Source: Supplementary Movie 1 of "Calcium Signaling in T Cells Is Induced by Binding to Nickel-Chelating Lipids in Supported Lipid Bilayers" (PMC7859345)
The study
The authors add cultured human Jurkat T cells to supported lipid bilayers on glass and image calcium in the cells. They vary the amount of nickel-chelating lipid, DGS-NTA(Ni), normally used to anchor histidine-tagged proteins, and test bilayers with and without protein ligands or blocking.

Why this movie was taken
It is one of a series on bilayers with different amounts of the nickel lipid. Here the bilayer contains 2 wt% DGS-NTA(Ni) in POPC and no protein ligand. The Jurkat cells express non-signaling rat CD48 and are loaded with the calcium dye Fluo4-AM (greyscale, brighter when calcium rises). Single panel, epi-fluorescence, 10x air objective, recording started when cells were added. 150 frames over 750 s, about 5 s apart. Scale bar (white, lower right) 50 µm.

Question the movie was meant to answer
What happens to the calcium signal of individual cells after they are added to this bilayer, in how many cells does it change, and when?

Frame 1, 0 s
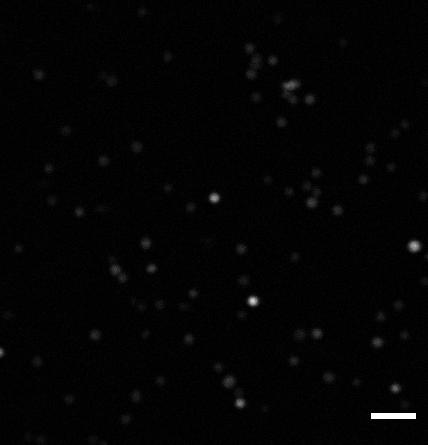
Jurkat cells, a human T-cell line, are settling onto a fluid POPC bilayer that offers no protein ligand, and most still hold calcium near rest. In T cells generally, receptor triggering lets Lck phosphorylate the receptor's ITAMs. ZAP-70 and LAT then activate PLCγ1, IP3 empties the ER store, and STIM1 opens Orai1 channels, so cytosolic calcium rises within seconds to minutes and can stay high or oscillate. Fluo-4 reports that rise as brightening of the whole cell. Rat CD48 does not signal, and its binding partner is absent here. The experiment therefore asks whether the bilayer itself, with 2% nickel-chelating lipid, can start this pathway. Exposed nickel could conceivably grip histidine-rich surface proteins and hold the membrane close, but nothing here tests that yet.

Of roughly 80 cells, nearly all are dim, round and separate or in small clusters, as expected of unspread cells. Three are clearly brighter, with a few intermediate. Those three may already have raised calcium on early contact, or may be damaged or heavily dye-loaded; a single frame of a non-ratiometric dye cannot distinguish these. Some of the faintest, blurred cells are probably still above the focal plane, so their dimness is not a secure baseline.

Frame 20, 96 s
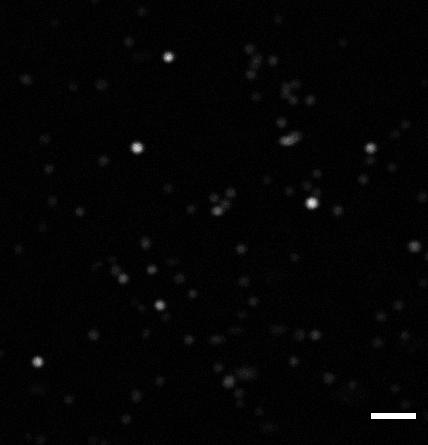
Individual Jurkat cells are firing separate calcium transients, while most of the population stays near rest. About seven of roughly 80 to 100 cells brighten in place at different times. One climbs by 30 s, peaks at 40-45 s and is almost back to its starting level by 96 s. Two more rise at 50-55 s, one by 81 s and three between 86 and 96 s. Touching neighbours mostly stay dim, so each cell seems to switch on independently rather than through a spreading signal.

The three cells that were bright at the start have faded, two of them to resting level by about 75 s and one partway. This corrects the earlier doubt: they were most likely finishing transients, not damaged or heavily dye-loaded.

A spike lasting under a minute fits brief IP3-driven store release with little sustained Orai1 entry, though the frames show neither. Contact with the bilayer could be the trigger, but spontaneous Jurkat spiking is also possible. Cells and small clusters are still landing, so contact times differ.

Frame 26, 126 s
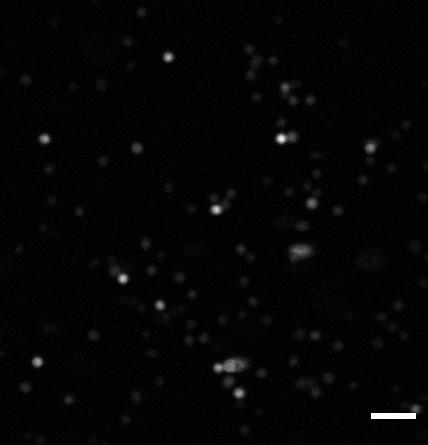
More Jurkat cells are switching on calcium, each on its own schedule. About seven newly brighten: three by 101-106 s, one by 111 s, two by 121 s and one that is only starting at 126 s. The rise takes one or two frames, as expected when a release or entry pathway opens abruptly.

Decay is slower and varies between cells. Three earlier responders fade over the 30 s, probably as SERCA and plasma-membrane pumps clear calcium, while several others stay bright. The brief spike described earlier is therefore not the only pattern, and Orai1 entry may prolong some responses.

One cell of a pair still blurred at 96 s is sharp and bright by 101 s while its partner stays dim. That close timing favours a contact trigger, but others had lain in focus for 25 s or more before firing, so the delay differs between cells. Two more blurred groups are sinking into focus; their brightness cannot yet be read as calcium. Most cells remain near rest.

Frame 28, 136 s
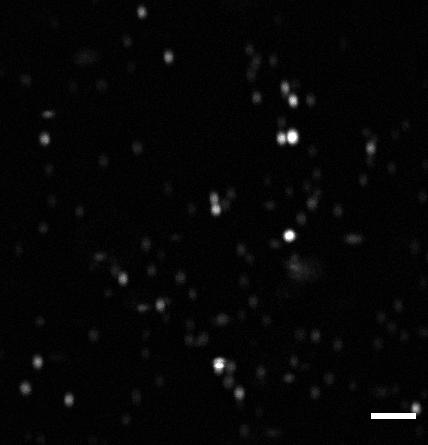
Calcium responses are recruiting faster: about six resting Jurkat cells brighten in place within 10 s. Four, three of them without touching neighbours, begin by 131 s and two flare at 136 s, while the cell just starting at 126 s reaches a strong signal. Such abrupt rises fit regenerative IP3-receptor release, probably joined by Orai1 entry. One of these cells was bright at 0 s and had been at rest since about 60 s, so a cell can fire again after recovering. Two earlier responders keep fading, one close to rest; smaller dips are uncertain because the focus shifts slightly.

Three of the six sit against or beside a cell that was already bright, and in one touching pair the second cell peaks as the first declines. This weakens the earlier case for independent firing. Shared landing time or paracrine ATP, known in T cells, could contribute, yet other touching neighbours remain dim.

One settling cell was already bright while blurred and is intensely bright once sharp, by 136 s. Its calcium may have risen before firm contact, or its dye load may be high, so it is poor evidence for a contact trigger.

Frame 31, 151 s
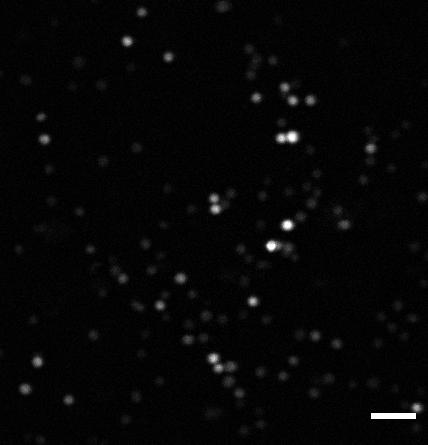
Recruitment continues: about six more Jurkat cells raise calcium, at staggered times. One responds by 141 s, another is strong by 146 s, and three flare by 151 s. A second of the cells bright at 0 s fires again here, rising from 141 to 146 s after resting since about 75 s, so repeat firing is not a single oddity. Another cell climbs gradually over the whole interval, suggesting slower store release or Orai1 entry than the one- to two-frame jumps. At least four have no touching neighbour, so paracrine signalling is not needed for most of them.

The clearest new case is a cell in a settling cluster. It is about as bright as its partner at 146 s, then flares by 151 s as both sharpen. Focus alone cannot explain that difference, so a response close to landing is likely, though what it senses remains unknown.

The intensely bright settler stays high while drifting about one cell diameter, so sustained calcium does not require firm anchorage. Elsewhere two overlapping cells separate, showing that their earlier brightness was partly summed. Several earlier responders fade, consistent with calcium clearance, and most cells remain dim.

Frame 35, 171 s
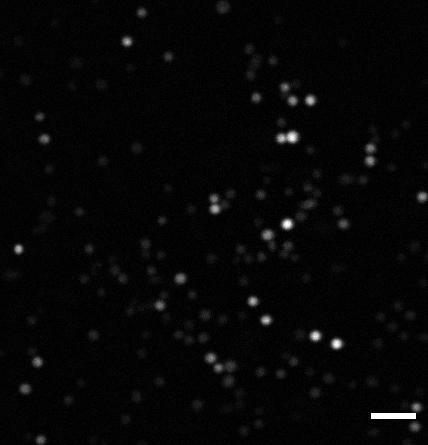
Recruitment of resting Jurkat cells continues: about eight more raise calcium, out of step with one another. Two brighten by 156 s, two by 161 s, two by 166 s after a weaker start, a slower one builds from 161 to 166 s, and one near the edge follows at 171 s. Nearly all were already visible in place, so a variable delay probably separates landing from triggering. One responder adjoins an active cell and two others rise in sequence about two cell diameters apart, but the rest look isolated; any paracrine help is not general.

A previously half-active cell brightens again by 156 s, suggesting renewed release or entry. Several responders remain high while others fade, two to near rest, consistent with different balances of Orai1 entry and pump clearance.

The intensely bright settler stops drifting and stays almost as bright to 171 s, about 35 s after it came into focus, probably through continuing Orai1 entry. By contrast, the cell that flared in the settling cluster at 151 s overlaps another at 156 s, and only a moderately bright, fading cell and a dim one emerge. Its response was brief or partly summed; its identity after the overlap is uncertain.

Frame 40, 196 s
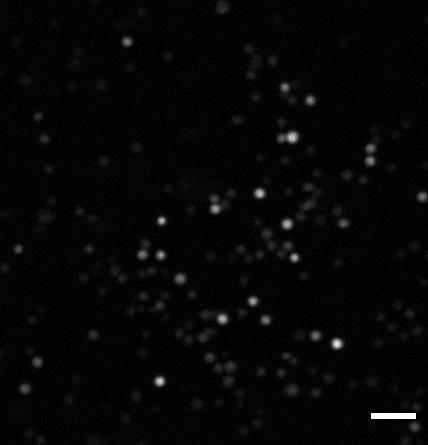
Calcium signalling in the Jurkat population is now turning over: new transients roughly balance those ending. Seven resting cells switch on in place, three of them together by 176 s, one by 191 s, two climbing from 191 to 196 s and one flaring at 196 s. At about seven in 25 s, recruitment no longer supports the acceleration I described at 136 s.

Meanwhile, at least five responders return close to rest and several others dim, as expected if pumps outpace store release and Orai1 entry. Others stay high throughout, probably with continuing Orai1 entry, so response length still varies widely.

Two responders about 20 µm apart fire 15 s apart, yet a cell touching the second stays dim, giving little support to paracrine spread. A newly settling cell comes into sharper focus by 196 s without a flare, so landing does not trigger every cell immediately. Most cells remain near rest, and the trigger is still unresolved.

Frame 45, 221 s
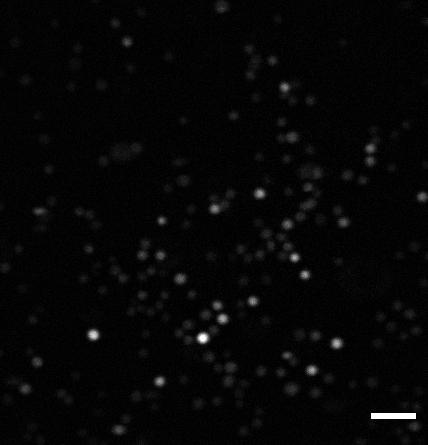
Calcium signalling keeps turning over, but endings now outnumber clear starts. Four Jurkat cells already visible in place switch on: one by 206 s, one that had been slightly raised by 211 s, and two by 216 s. One of these jumps from near rest to the brightest in the field within about 5 s, fitting abrupt IP3-driven store release, probably followed by Orai1 entry. Its adjacent cells stay dim, again arguing against general paracrine spread.

At least four responders return close to rest, and many more dim. Continuing flares and steady resting cells make dye bleaching an unlikely main cause, so pumps are probably outpacing release and entry. A few responses persist.

Cells are still landing: one becomes moderately bright as it sharpens by 211 s, and another brightens beside a cluster while moving away from it, so focus or overlap may explain these. The whole field smears at 211 s, making intensities there unreliable, but the two flares seen at 216 s outlast it.

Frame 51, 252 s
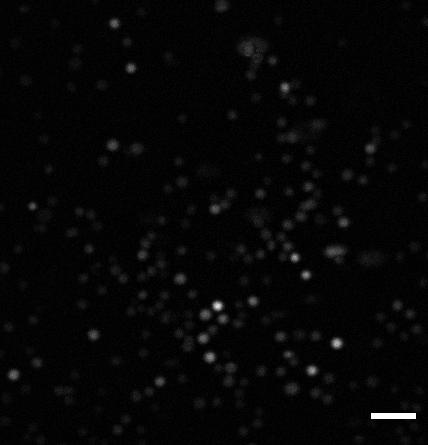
Jurkat calcium signalling keeps turning over, with more cells fading than clearly firing. Five cells already in place rise: one flares by 237 s, one climbs from a slightly raised level to a peak by 242-247 s, one fires by 247 s, and two strengthen by 252 s. A persistent responder dips through 237 s and rises again by 252 s, suggesting renewed store release or Orai1 entry rather than one prolonged response.

The cell that was brightest at 221 s fades steadily to a modest level, and at least four others approach rest, probably as pumps outpace release and entry. A few remain high.

Three of the new rises lie within one or two cell diameters of recent responders, so local paracrine help is more plausible there than I allowed at 221 s. However, a cell among them stays dim, and shared landing time could also explain the pattern.

More cells and clusters are landing. Several come into focus dim, again showing that contact does not trigger every cell at once.

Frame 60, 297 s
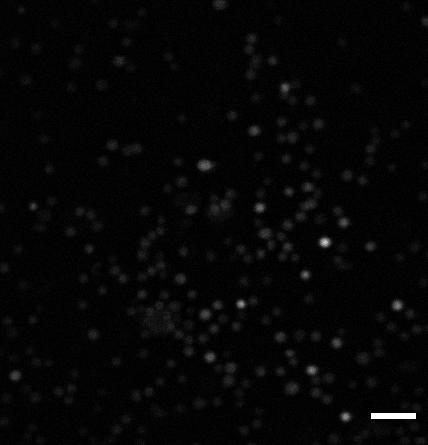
Calcium signalling keeps turning over, but more of the new bright cells are now recent arrivals. Three cells already in place rise: a partly active one peaks by 262 s and is modest by 292 s, an isolated one lights by 262 s and fades by 297 s, and one resting beside an earlier responder climbs by 272-282 s and stays up. A fourth, already raised, strengthens and persists.

One settler, bright while sharpening at 262 s, stays high for over 30 s, longer than focus or overlap alone would explain, so Orai1 entry probably sustains it. A neighbour that landed nearby at about the same time is only modest. Another settler is bright by 267 s, and one appearing at 282 s strengthens by 297 s. Early contact responses are therefore plausible, though some may begin before landing. A brief flash in a settling cluster at 267 s may be overlap.

At least five older responders approach rest, as expected if pumps outpace entry.

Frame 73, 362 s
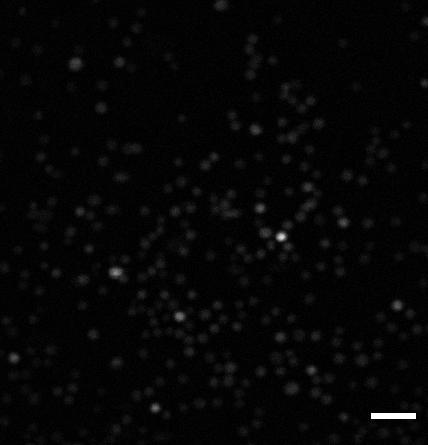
Calcium responses in the Jurkat population are thinning out, with old transients ending and few new ones starting, even as more cells land. Four cells already in place fire. One flares by 307 s, stays high to about 332 s and is near rest by 352 s. A second, dim at 312 s, is up by 317-322 s and falls to about half its peak by 362 s. Two more light by 362 s, and one of these jumps sharply while its touching neighbours stay quiet. The first two responses both stay above half height for only about 30-40 s, which fits store release with limited Orai1 entry, the slower decay of the second perhaps reflecting somewhat more entry.

Three bright cells emerge from blurred, settling groups. One sharpens by 317-332 s and stays raised to 362 s, so focus alone is unlikely to explain it. Another, at 352 s, lands on resting cells and may be partly overlap; the third has a dim partner. Most settlers arrive dim, so landing rarely triggers an immediate response.

The brightest cell at 297 s and at least five others have faded, probably as pumps outpace entry. One bright object separates into two dim cells by 317 s, so overlap had inflated its signal.

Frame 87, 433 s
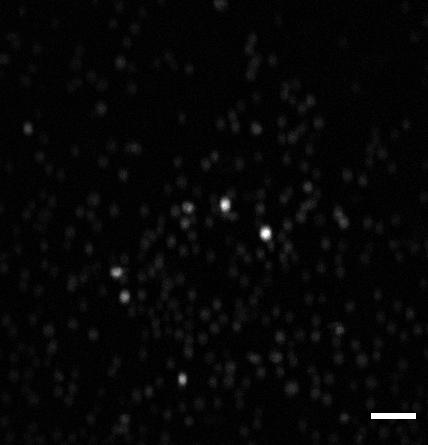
Calcium firing continues at a low rate, so the thinning I described at 362 s has not become silence. About eight Jurkat cells already in place respond at scattered times: two by 372 s, two by 388 s, one by 408 s, two by 423 s and one at 433 s. The last, modestly raised earlier, becomes the brightest between 423 and 433 s, fitting abrupt store release. Two others are largely back toward rest within 10-25 s of their flares, while another stays modestly up for about a minute, probably with some Orai1 entry.

A bright cell lying against dim neighbours climbs to a peak at 388 s and then declines in place, so overlap alone cannot explain it. Nearby, a blurred arrival is already raised at 388 s, sharpens by 398 s and is still up at 433 s. Its calcium may have risen at or before contact.

At least five earlier responders fade, as expected if pumps outpace entry. Most of the population stays dim; vertical smearing from 423 s makes small dips uncertain.

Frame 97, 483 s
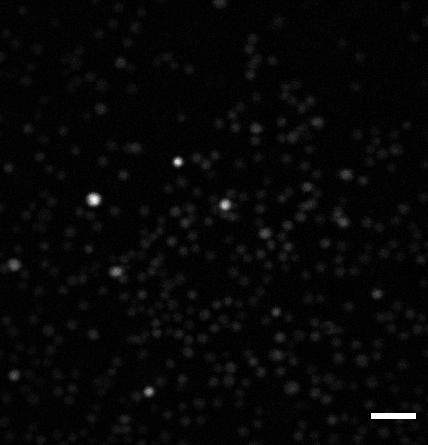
Calcium signalling stays sparse and staggered, with fresh transients replacing those that end. Five Jurkat cells already in place clearly respond. Two flare by 458 s, one after a faint start at 448 s, while a third rises modestly and stays up. A fourth builds from 473 to 483 s, and a fifth goes from rest to the brightest in the field between those times, fitting abrupt store release. Their neighbours stay dim, so spread between cells is not needed. The smearing clears by 458 s, but these rises far exceed the sharpening of nearby cells.

Durations again diverge. One of the 458 s cells has lost most of its rise 25 s later. The brightest cell at 433 s falls by half by 468 s and to a quarter by 483 s, probably as pumps outpace entry, whereas a neighbouring responder remains high for almost 50 s, probably through Orai1 entry.

A blurred group arriving near the edge brightens by 468 s as it settles; overlap or focus may contribute. Most cells, including long-settled ones, remain near rest.

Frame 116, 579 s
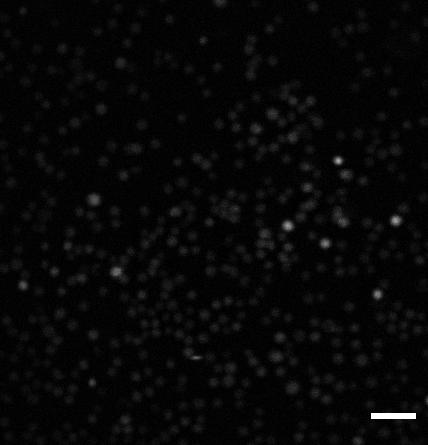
Calcium firing stays sparse, and response length still varies widely. About eight Jurkat cells already in place respond: one by 503 s, two by 518 s, three between 539 and 544 s, one that rises from 534 s, peaks near 549 s and remains high, and one that builds slowly to be bright by 579 s while its neighbours stay quiet. One of the 539 s cells is near rest by 574 s. The last of the eight is the intensely bright settler of 136 s, at rest since about 250 s, so a cell can fire again after minutes of quiet. An older modest responder dims, then rises again at 579 s, suggesting renewed store release or Orai1 entry.

Two of the three brightest cells at 483 s are near rest by 513 s. The brightest stays high to about 534 s, then declines over 45 s, probably because Orai1 entry delays pump-driven recovery.

One strong responder is faint at 534 s and bright from 539 to 579 s although it had been in place for about three minutes, so its rise is not an immediate contact response. Another cell is already bright while moving at 564 s and remains so once still, implying its calcium rose before stable attachment, or its dye load is high. Most newly landed cells remain dim.

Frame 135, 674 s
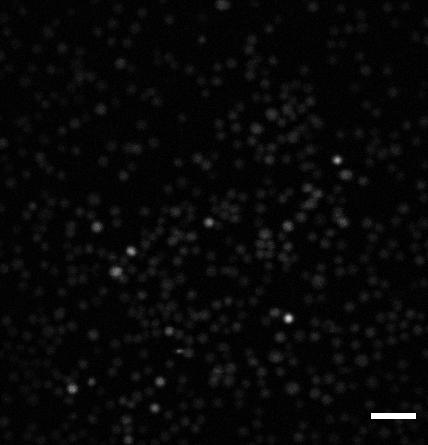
Calcium firing has picked up modestly from the previous interval, but still involves only a small minority of what are now roughly 500 Jurkat cells. About fourteen cells already in place respond at scattered times: three by 604 s, seven between 619 and 639 s, one by 644 s and three by 674 s, including the brightest in the field. That cell is barely raised at 659 s, which fits abrupt store release. At least five of the responders had fired minutes earlier and returned to rest, so recovered cells can respond again.

Response length still varies. One cell is bright at 639 s but near rest by 664 s, another stays high for about 50 s, and a cell already raised at 579 s peaks near 589 s, then declines over the next 80 s, probably as pumps gradually overtake release and Orai1 entry. Three older responders approach rest by 624 s.

One unusually small, compact cell stays almost steady for 95 s while others rise and fall; heavy dye loading or damage is at least as likely as sustained Orai1 entry. A cell that is bright at 609 s and dims by 644 s is long settled, not a newcomer, and most newcomers stay dim.

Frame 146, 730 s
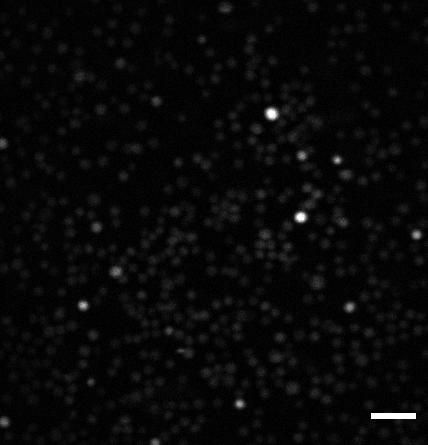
Calcium signalling almost pauses, then restarts in other Jurkat cells. By 695 s most of the cells bright at 674 s have faded. The brightest of them has lost more than half its signal by 695 s and is near rest about 30 s after 674 s, while another takes about 45 s, probably reflecting different balances between pumps and Orai1 entry.

From 705 s at least seven cells away from the edges brighten, most of them already in place: two by 705 s, three more by 720 s alongside a modest one, and others by 730 s. One jumps from a slightly raised level between 695 and 705 s to become the brightest in the field. It stays high for 25 s, fitting abrupt store release probably prolonged by Orai1 entry. Another strong responder flares between 710 and 720 s. Close neighbours of both stay dim, so spread is not needed.

Two older responders persist throughout. Over 12 minutes the response remains scattered and asynchronous in a small minority of cells at any one time; this bilayer alone cannot separate a nickel effect from other contact cues or spontaneous spiking.

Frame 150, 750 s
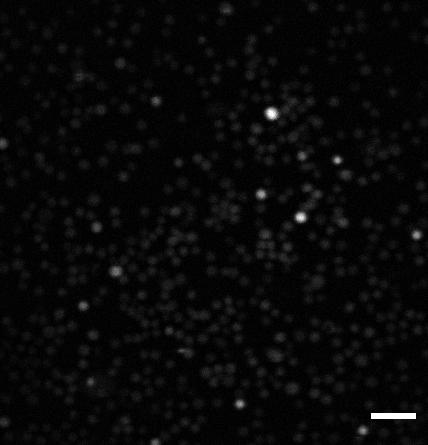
Calcium firing continues at its slow pace to the end of the recording, with endings and starts roughly balanced. One Jurkat cell already in place rises by 735 s, strengthens by 740 s and holds to 750 s while its neighbours stay dim. Another near the edge is visible at 745 s and bright at 750 s. Both rises fit store release, with Orai1 entry possibly holding the first up.

One responder falls to near rest within about 15 s and two others fade more slowly. The brightest cell stays high throughout, probably because Orai1 entry offsets the pumps. One cluster brightens at 740-745 s and dims by 750 s, and a dim cell brightens as a blurred arrival overlaps it; overlap or focus could explain both.

At 750 s only about a dozen of several hundred cells are clearly raised, with no synchronous, population-wide response. Without a nickel-free comparison, contact triggering and spontaneous spiking both remain possible.

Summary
Jurkat cells settle onto a fluid POPC bilayer that offers no protein ligand, and a minority fire calcium transients one by one. In T cells generally, PLCγ1-made IP3 releases stored calcium and Orai1 entry prolongs the signal; Fluo-4 shows only the resulting rise. About three of some 80 cells are bright at 0 s. These signals fade, so they were probably ongoing transients, and two of those cells fire again at 136-146 s. New responses start by 30 s and are most frequent at about 100-200 s, when roughly 27 of 145 cells are raised (151 s). From about 200 s endings match or outnumber starts, with about 20 of some 235 cells raised at 252 s. Cells keep landing, but most stay dim: only about a dozen or fewer of some 390 cells at 483 s, and about a dozen of some 550 at 750 s, are raised. Most responses rise within one or two frames and stay above half height for about 20-90 s (median about 45 s), a few for nearly three minutes. About a dozen cells return to rest and fire again, often minutes later. No synchronous population-wide rise occurs.

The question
The movie answers it largely. Calcium usually rises abruptly in single, scattered cells at variable times, then falls. About a fifth of visible cells are raised at 151 s, just under a tenth at 252 s and 2-3% at 483 and 750 s. Over the whole recording there are roughly 140 clear onsets in about 120 cells, about a fifth of those that could be followed. The total is approximate, because cells overlap and some tracks break. True delays after contact are unknown for the earliest cells, which were down before the first frame, and some cells were bright while still settling.

The movie alone does not show the cause. Counted the same way, about 19% of cells respond in the paper's movie with 5% nickel lipid and about 29% with 10%, against about 60% on anti-CD3 (OKT3) glass. Only 4-5% respond on two BSA-blocked bilayers that contain 10% nickel lipid and carry protein. Spontaneous spiking or landing alone therefore probably explains only a small part of the response, and something on the exposed bilayer probably matters. That could be nickel, but there is one movie per condition and no nickel-free, unblocked bilayer, so other surface cues remain possible.

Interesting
1. The earliest arrivals respond more often than later ones. About a quarter of cells arriving at 100-200 s fire within 150 s, against 8% of those arriving at 300-450 s and 3% at 450-600 s. Nickel sites filling up with soluble or cell-derived proteins could explain it, but responses also decline with arrival time on OKT3 glass, so changes in the waiting cells or their surroundings may be enough. I am confident of the decline, but not of its cause. Adding fresh cells to a used bilayer, with each trace aligned to landing, would test this, alongside nickel-free and EDTA-stripped bilayers.

2. Response length differs greatly between cells on the same bilayer, and some cells fire twice. Some may rely on store release alone, while others add Orai1 entry. The variation is clear; the mechanism is a guess. Calcium-free medium or an Orai1 blocker should shorten the long responses and spare the brief ones.

3. Nickel might act by gripping the receptor or its neighbours. In other work, tethering receptor-bound Fab to a nickel bilayer through a histidine tag trapped the receptor in close contacts and gave very strong signalling (PMC8488633); whether untagged surface proteins bind well enough is untested here. Confidence is low. Free imidazole or histidine, which compete for nickel, should reduce firing if this is right.

4. Several bright cells touch at 151 s, in at least three pairs, although many touching neighbours elsewhere stay dim. Paracrine ATP or shared landing time could link them, or chance may suffice. Confidence is low. Spatial statistics on tracked onsets, with and without apyrase to destroy ATP, would separate these.

